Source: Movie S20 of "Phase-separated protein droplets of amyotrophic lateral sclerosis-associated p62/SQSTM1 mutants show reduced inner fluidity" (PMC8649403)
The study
P62 is an autophagy adaptor that gathers with ubiquitinated proteins into droplets in cells. The authors compare wild-type p62 with mutants altered in or near its LC3- and KEAP1-binding regions, many of them linked to ALS/FTD, testing partner binding, stress signalling, degradation and droplet properties.

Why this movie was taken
It belongs to a photobleaching (FRAP) series, one movie per p62 version. This one shows p62 T350A, a KEAP1-binding-defective mutant used as a comparison, tagged with GFP and expressed by transfection (24 h) in Huh-1 human liver cancer cells. The single greyscale channel is GFP-p62 fluorescence; the bright body is a p62-positive droplet. In this series the central part of droplets about 1.6-1.9 µm wide was bleached with a 488 nm laser. The printed clock runs from 0 to 20 min; the frame interval is not stated, nor whether the first frame precedes the bleach. Scale bar 1 µm.

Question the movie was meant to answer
How does GFP-p62 T350A fluorescence within the droplet behave over time after part of it is bleached?

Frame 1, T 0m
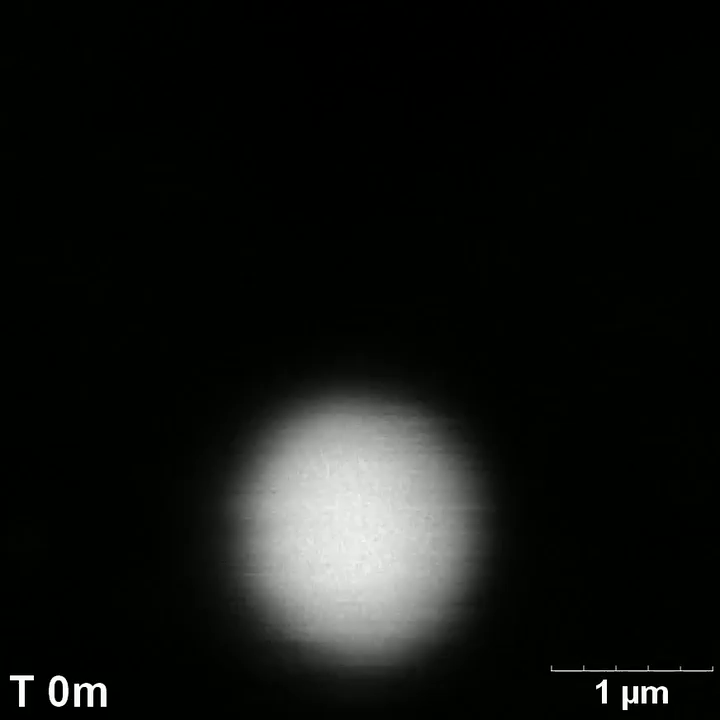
P62 has condensed here into a single, nearly round body about 1.6 µm across, and GFP-p62 T350A fills it without a gap. The signal is strongest in the middle and fades toward the rim, as expected of a filled sphere blurred by the optics. The centre shows no dark spot, so this is most likely the state before the bleach. The surrounding cytoplasm is almost black, so p62 is far more concentrated inside than outside, although display scaling may hide a dilute pool.

In other work, p62 builds such droplets by polymerising through its PB1 domain into filaments, which polyubiquitinated cargo bound at the UBA domains crosslinks. LC3 binding then links them to autophagosome membranes, and KEAP1 is normally drawn in through the neighbouring KIR motif. T350A weakens that KEAP1 contact, and this droplet shows that the mutant can still be concentrated into a condensate, though endogenous p62 may contribute.

Bleaching the core will destroy GFP fluorescence there without removing the protein. Any return must come from unbleached p62 moving in from the droplet's outer part or from the cytoplasm, so its speed and extent will report how mobile p62 is. The round outline suggests surface tension, but one still image cannot distinguish liquid from gel.

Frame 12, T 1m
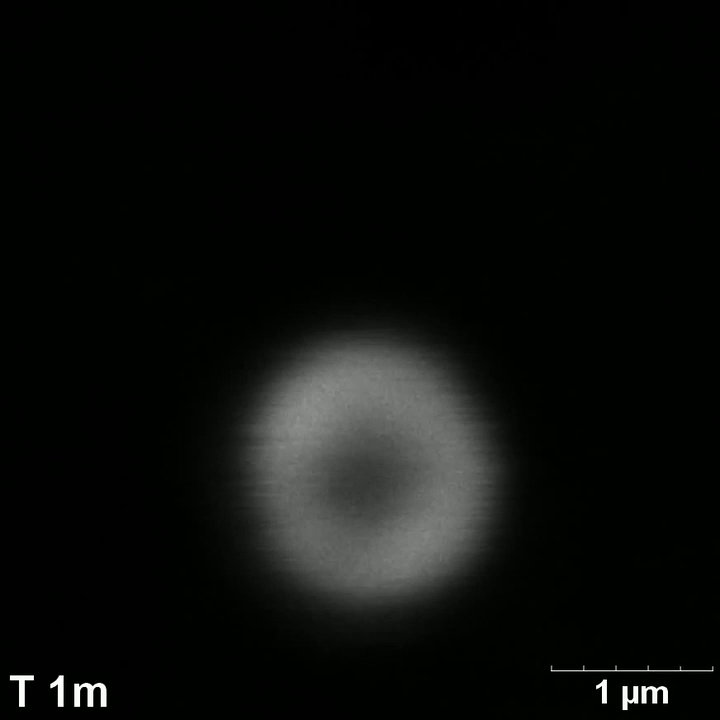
The bleach has now hit the core, confirming that the opening frame was pre-bleach, and p62 T350A is already moving back in. Just after the pulse the centre was nearly black inside a ring of surviving GFP-p62. Within about 1.7 minutes the hole has become shallower, smaller and softer-edged, and the core has risen from about a quarter to more than half of the ring's brightness. This gradual filling from the edges fits unbleached p62 diffusing inward and mixing with bleached molecules, so at least part of the p62 network is mobile, probably through PB1 and ubiquitin contacts that break and re-form.

The ring also dropped to a little under half its former brightness, probably because the bleached spot spans about half the width of this small droplet and its blurred edge reached the rest. The ring then brightens by about a quarter while the core fills, and the summed signal in the focal plane climbs from roughly 45% to 63% of its starting value. Mixing within the plane cannot do that, so p62 is probably also arriving from the cytoplasm or from less-bleached parts of the droplet above and below, although focus change or recovery of GFP from reversible dark states could contribute. The droplet drifts but stays round and similar in size, so bleaching did not disrupt the condensate.

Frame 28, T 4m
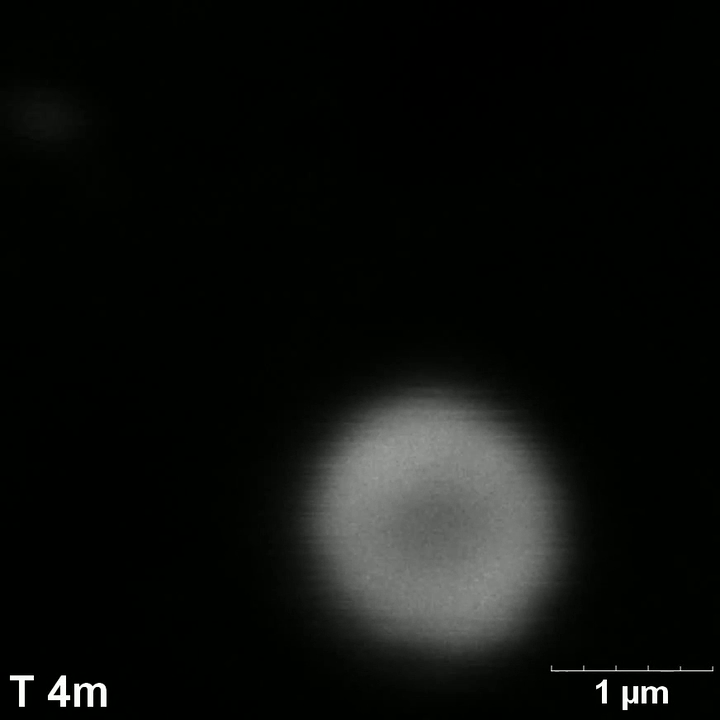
P62 T350A keeps refilling the bleached core, but slowly: over about three minutes the dark centre has faded steadily to a shallow dip, without a sudden step. A small protein diffusing freely would cross this sub-micrometre distance in well under a second, so p62 is probably held back by repeated binding and release within its PB1- and ubiquitin-linked network. This looks like a viscous, still exchanging condensate rather than a fixed solid.

The outer zone has brightened modestly while the core fills. Mixing within the droplet alone should have dimmed it, so this strengthens the case for fresh GFP-p62 arriving from the cytoplasm, though unbleached p62 above and below the focal plane, or a focus shift, could also contribute.

The droplet moves about half a micrometre but stays round and similar in size. A very faint second body now appears at the edge of view, probably another p62 droplet, small or out of focus, carried in by cell or stage drift; it does not touch this one.

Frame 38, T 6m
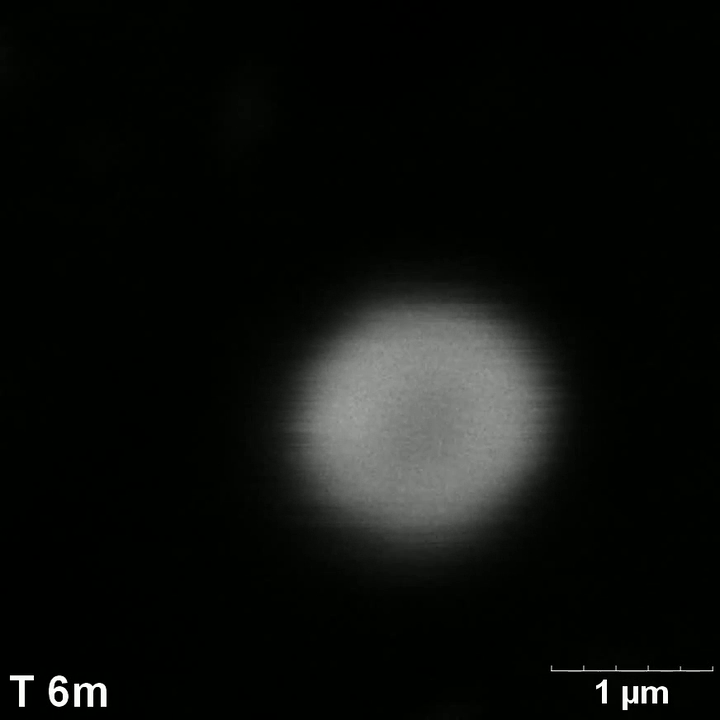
P62 T350A has nearly evened out inside the droplet: the bleached core is now only a faint, broad dip, and the remaining difference from the outer zone is shrinking slowly. Because diffusive flow weakens as the gradient flattens, slowing is expected and need not mean that p62 is becoming trapped. A small immobile fraction could also leave such a dip.

The outer zone holds its brightness or gains slightly as the core fills, so supply from the cytoplasm or from outside the focal plane still fits. Flattening reports mixing; full recovery would also require replacing bleached molecules, and the droplet probably remains dimmer than before the bleach.

The droplet wanders back and forth, ending about 0.6 µm away, while the faint neighbour does not follow the same path. That weakens my earlier explanation of simple cell or stage drift and suggests local motion, probably cytoplasmic jostling or transport. Another very faint body comes into view, but no contact or fusion occurs.

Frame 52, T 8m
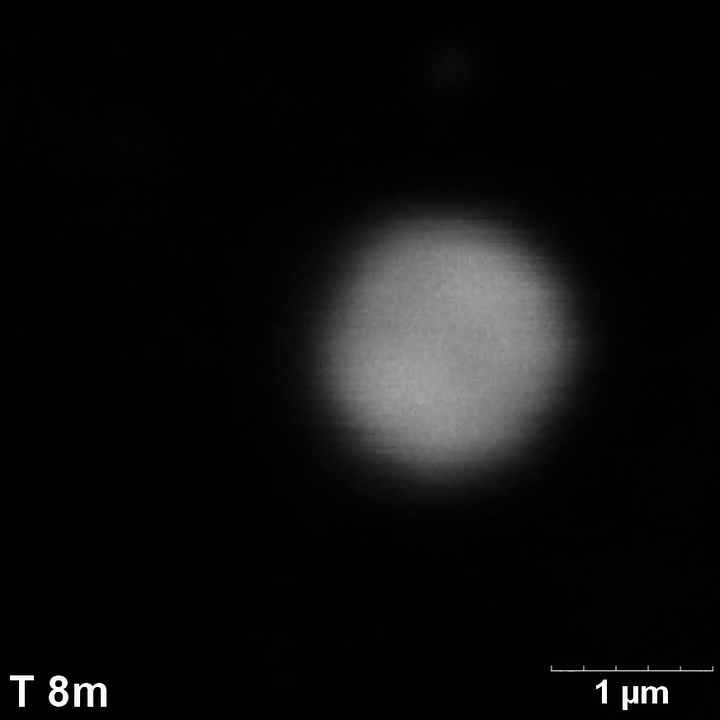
P62 T350A has almost erased the bleached core, but the remaining unevenness has changed shape: by about 6.5 minutes the round central dip becomes a faint dim band between two slightly brighter zones on opposite sides. This pattern then turns by roughly 65° over the next 1.7 minutes while keeping its form, so the droplet is probably rotating as a body while p62 mixes more slowly inside it. A focused laser bleaches a column through the droplet's depth, so one possibility is that the droplet has rolled and now shows that column from the side. Uneven exchange at the surface could also make two lobes, but would not readily explain their turning together.

This qualifies my earlier reading: some of the late fading of the dip may be rotation rather than inward diffusion. The contrast is nevertheless very weak, so most p62 still appears to have mixed. Overall brightness barely changes, giving little sign of further net supply. The droplet keeps wandering but stays round and about the same size, without touching its faint neighbours.

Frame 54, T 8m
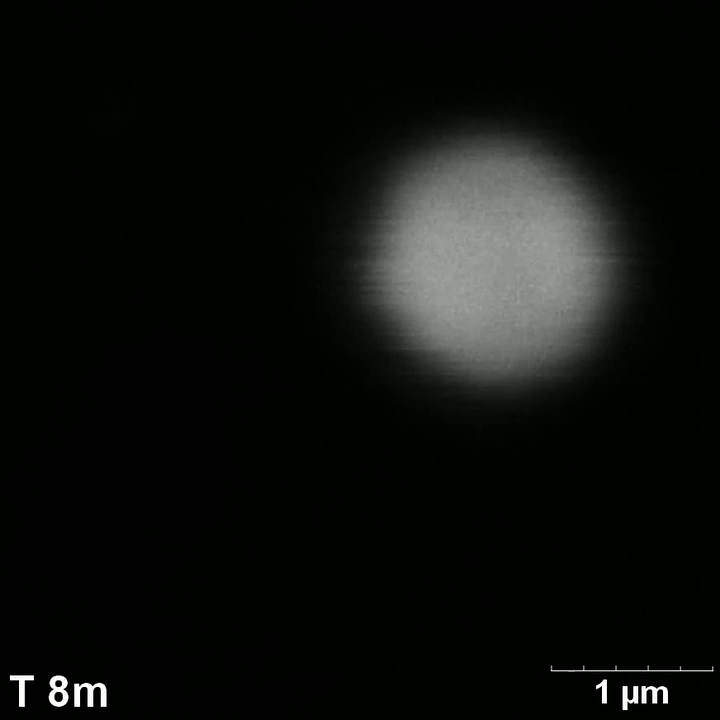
The p62 T350A droplet moves and turns faster than its interior evens out. Within one recorded interval, about 20 seconds, it travels about 0.6 µm, while the faint dim band swings back from a diagonal to nearly upright and its two slightly brighter flanks turn with it. That undoes most of the earlier turn, by about 45°, so the droplet is probably rocking rather than spinning steadily, although contrast is now so low that the angle is uncertain. A droplet this size could move and turn this much by thermal and motor-driven stirring of the cytoplasm, so directed transport is not needed. Ragged edges along the scan lines suggest it also jitters during a single scan.

The band is perhaps weaker still, so p62 is probably near even mixing, but overall brightness does not rise, which again gives little sign of net supply from the cytoplasm. The droplet stays round and nearly the same size. Its clearer faint neighbour is lost from view, most likely out of focus; no fusion is seen.

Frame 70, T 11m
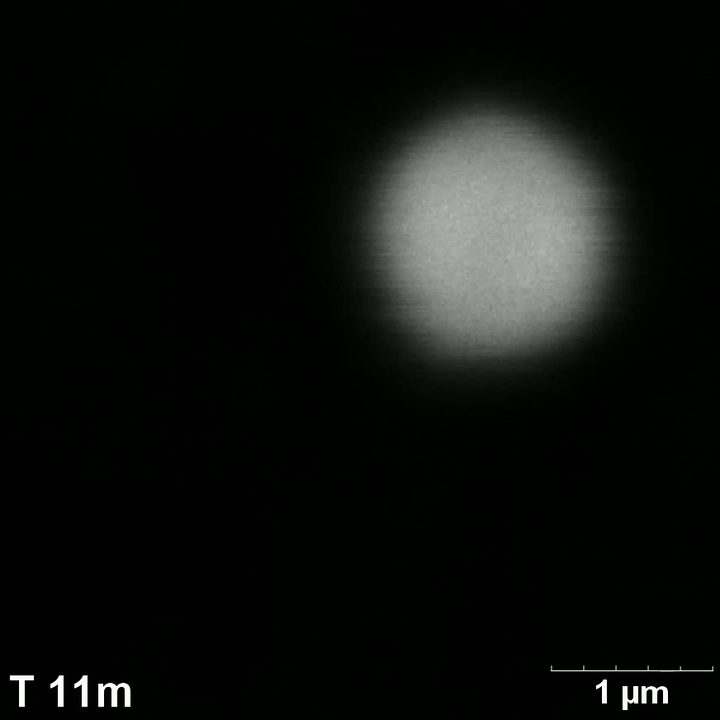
P62 T350A has mixed almost evenly through the droplet, and what continues now is probably slow replacement of bleached molecules. After a slight dip near 9 min, the whole droplet brightens by about a tenth and stays brighter through 11 min, core and outer zone together. Internal mixing cannot raise total fluorescence, so this fits GFP-p62 entering from the cytoplasm and spreading inward about as fast as it arrives. The gain is small, however, and a droplet moving through the focal plane could produce much of it. If it holds, it softens my earlier reading that net supply had nearly stopped.

A trace of the dim band remains between two flanks, and it now stays close to upright, varying by no more than about 15°. The droplet has therefore largely stopped turning in the plane, while the band keeps weakening; a small, slowly exchanging fraction of p62 could preserve what is left. The droplet keeps jostling by a few tenths of a micrometre but stays round and similar in size, with no sign of growth, fusion or dissolution.

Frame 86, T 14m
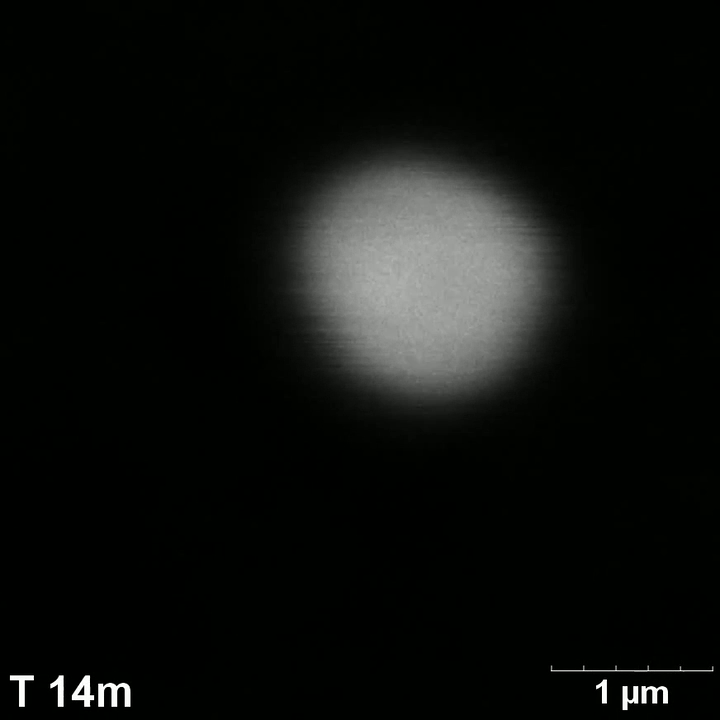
P62 T350A has reached a near-plateau: the bleached and unbleached molecules are now so well mixed that the old core can barely be told from the rest of the droplet. A trace of two slightly brighter flanks lingers to about 12 min, then becomes hard to separate from noise, which argues against a large immobile p62 fraction fixed in the bleached zone.

The droplet dims at 13 min and brightens again by 14 min, ending close to its 11 min level. At its dimmest the outer zone has lost more signal than the centre, and the outline is about 5% narrower. A droplet bobbing out of its widest plane would show just that, so focus explains the loss and regain better than p62 leaving and returning. This weakens my last note: the small rise before 11 min may also have been focus, so continued supply from the cytoplasm is unproven.

The droplet wanders about half a micrometre and its outline becomes slightly oval, then rounder, then a little lopsided. Movement during scanning could cause this, so it is not firm evidence of liquid deformation.

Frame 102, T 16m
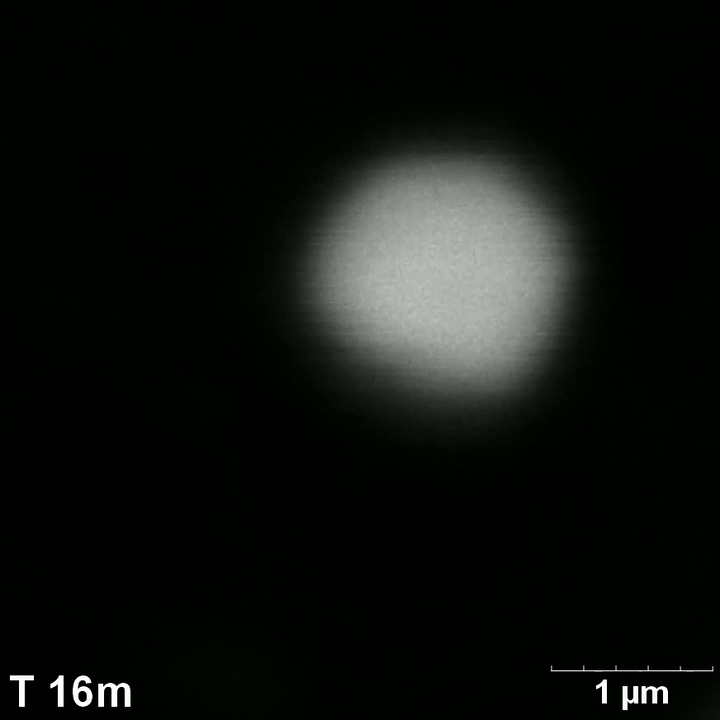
P62 T350A stays evenly mixed: neither the bleached core nor the two-flank pattern can be picked out. That further argues against a large fixed fraction in the bleached zone. From 14 to 16 min the whole droplet brightens steadily by about a tenth, core and outer zone together, and its outline widens very slightly. The rise is more gradual than the earlier flicker, so slow entry of GFP-p62 from the cytoplasm becomes somewhat more plausible again, but the droplet's drift through focus could still explain a gain this small.

The outline now has a flatter, hazier side, most obvious over the last minute or so, while the droplet shifts by only a few tenths of a micrometre. Scan jitter alone, which I favoured earlier, explains this less well. The condensate may be pressing against an unlabelled organelle or membrane and yielding, as a soft body would, though a tilted or partly out-of-focus droplet could look similar. A fainter haze has faced the same way since the first minutes, even while the internal band turned, so it is probably not a patch fixed on the droplet.

A very faint, blurred second body, probably another p62 droplet out of focus, appears at the edge of view about 15 min but stays well apart. No fusion or splitting occurs.

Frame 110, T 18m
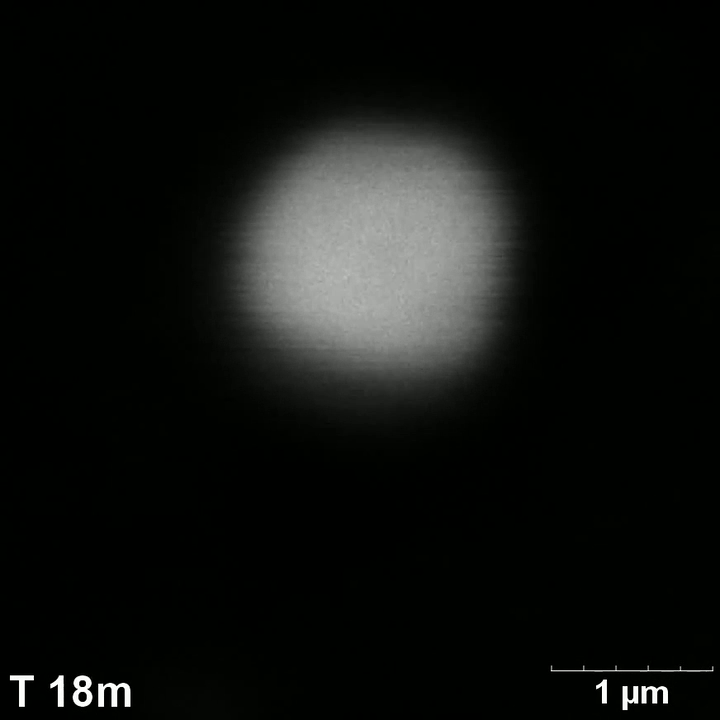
P62 T350A stays evenly mixed within the droplet, with no trace of the bleached core or the two flanks, so redistribution has effectively reached its plateau. The droplet's centre is slightly dimmer at 18 min than at 16 min, by about 7%, but its outline is broader by a similar fraction, so the summed signal in the focal plane does not fall. The droplet is therefore not losing p62 overall; a focus shift or slight flattening of the body is the likelier cause. The centre no longer brightens as it did before 16 min, so slow net entry of GFP-p62 is neither confirmed nor excluded.

The flatter, hazier side softens near 17 min, then returns facing roughly the same way, even though the droplet ends about 0.4 µm from where it began. A fixed obstacle, one version of my earlier idea, would not follow it so closely. An unlabelled membrane moving with the droplet, or part of the condensate lying out of focus, fits better. The droplet neither fuses nor divides.

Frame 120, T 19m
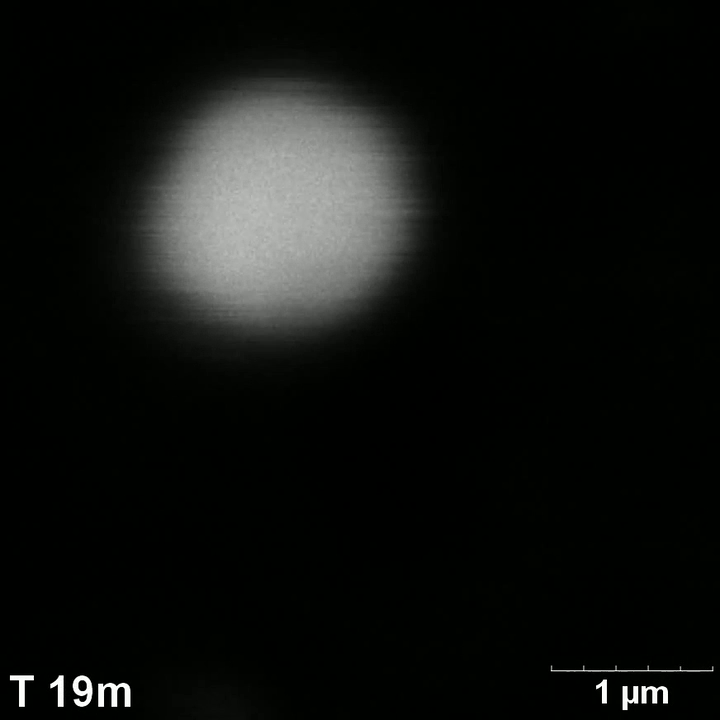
P62 T350A remains evenly mixed at its plateau, with no bleached core or two-flank pattern returning. The droplet's centre is slightly brighter than at 18 min, but its outline has narrowed again and the summed signal is no higher. Brightness and width trading places in this way fits drift through focus, or small changes of shape, better than p62 leaving and re-entering or steady loss to imaging.

The condensate is still free to move: it first shifts one way, reverses, then ends about 0.6 µm from its start, a wandering path that suits cytoplasmic jostling without requiring directed transport. Its outline stretches along one diagonal, then tilts the other way, and rounds up again. Sideways motion during a scan would skew a round droplet this way, so this is weak evidence of deformation. The hazy side weakens at times but keeps roughly the same facing. The very faint body seen at the edge of view since about 15 min becomes clearer again, probably another p62 droplet out of focus, well separated from this one.

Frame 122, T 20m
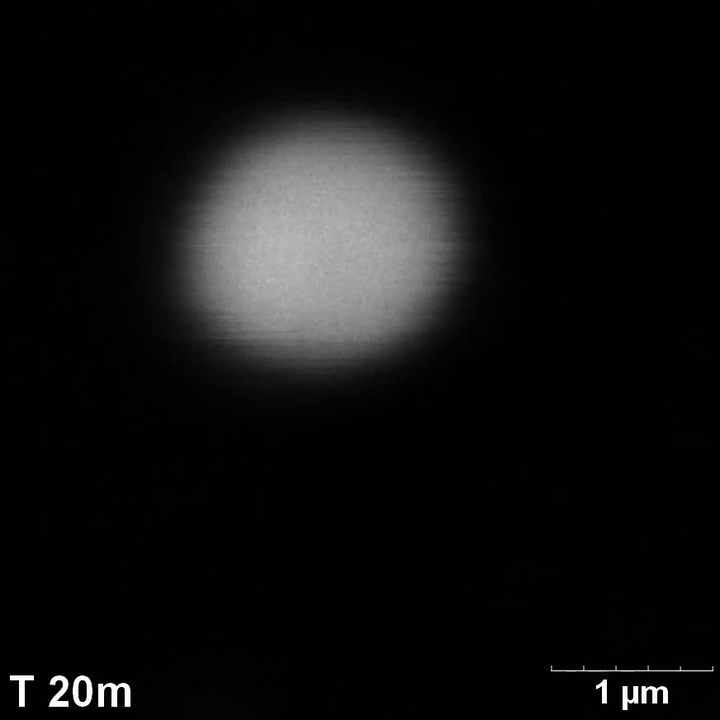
P62 T350A ends the movie at its plateau: GFP fluorescence is still spread evenly through the droplet, with no trace of the bleached core and little change in overall brightness since the previous image. The centre has returned to about three quarters of its pre-bleach brightness, and the summed signal in the focal plane to about 85%, consistent with bleached molecules still present and incompletely replaced. The bleached and unbleached molecules have mixed as far as this imaging can resolve. Most of the evening-out took place in the first 6 to 8 minutes, so the p62 network is mobile but slow, probably because its PB1 and ubiquitin contacts keep breaking and re-forming. In other work, wild-type GFP-p62 in the same cell line also recovered over minutes, about 9 on average, and was judged gel-like (PMC7782522).

The droplet shifts by about 0.3 µm and looks slightly wider than tall, which motion during the scan could explain. It remains one intact body of similar size, while the faint neighbour almost fades from view, probably out of focus.

This droplet suggests that normal KEAP1 binding is not essential for p62 to rearrange, although endogenous p62 in the droplet could still bring some KEAP1. Whether T350A changes the rate needs many droplets of each kind, and the share resupplied from the cytoplasm remains unresolved.

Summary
P62 builds droplets by polymerising through PB1 and crosslinking with ubiquitinated cargo; this is known from other work (PMC5939046). Here, GFP-p62 T350A fills one round droplet about 1.6 µm wide at 0 min. The bleach then leaves a nearly black core inside a ring dimmed to a little under half. Within 2 min p62 is moving back in from the edges, and by 4 to 6 min the core is only a shallow dip. The ring brightens by about a quarter in the first 2 min instead of dimming as the core fills, so mixing inside the focal plane is probably not the only source. From about 6.5 min the remaining dip is a weak band between two flanks, which turn together by about 65° and then swing most of the way back, so the droplet probably rocks. The pattern fades by about 12 min, and fluorescence then stays even to 20 min, with small ups and downs of brightness and width that mostly fit focus drift. The droplet wanders throughout but remains one body of similar size. p62 in this condensate is therefore mobile but slow, probably because its network contacts keep breaking and re-forming.

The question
GFP-p62 T350A fluorescence returns to the bleached core gradually. The core matches the outer zone by about 7 min, and the droplet is even by about 12 min. The movie answers this clearly in kind and partly in amount. The 0 min frames show the intact and then bleached core, 1 to 6 min show refilling, and 11, 16 and 20 min show even fluorescence. At the end the centre has about three quarters of its pre-bleach brightness. The summed signal in the focal plane fell to about 45% at the bleach, reached about 70% by 6 min and about 85% by 16 to 20 min. That fits loss of bleached GFP with partial resupply, but focus changes and unknown display scaling prevent a firm mobile fraction. In the study's wild-type bleaching movie, a hole of similar size loses half its contrast in under a minute, against about 1.7 min here. That hints at slower mixing with T350A, but one droplet of each, differing in size, cannot establish it.

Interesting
1. The droplet may rock as a body while p62 inside mixes more slowly (about 6.5 to 8.5 min). This could make late recovery look faster or slower than it is. Confidence is moderate, because contrast is weak, though both flanks turn together and back. Bleaching an off-centre stripe and imaging fast in 3D would test it.

2. The summed signal keeps rising after the bleach, fastest in the first 2 min and more slowly to 16 min, suggesting entry of cytoplasmic p62. Confidence is low to moderate, since exchange with unbleached p62 outside the focal plane, GFP dark-state recovery and focus could explain it. Bleaching whole droplets and measuring volume-summed recovery, with a second-colour p62 or reference dye, would separate these.

3. A flatter, hazy side is most obvious from about 16 to 19 min and keeps roughly the same facing as the droplet moves. It could mark contact with a membrane, perhaps a forming autophagosome, as these form on p62 bodies in the same cell line (PMC7782522). Confidence is low: a fainter haze faces the same way from the first minutes and did not turn with the internal band, so tilt or focus may explain it. Co-imaging LC3 and an ER marker, followed by correlative electron microscopy, would test it.

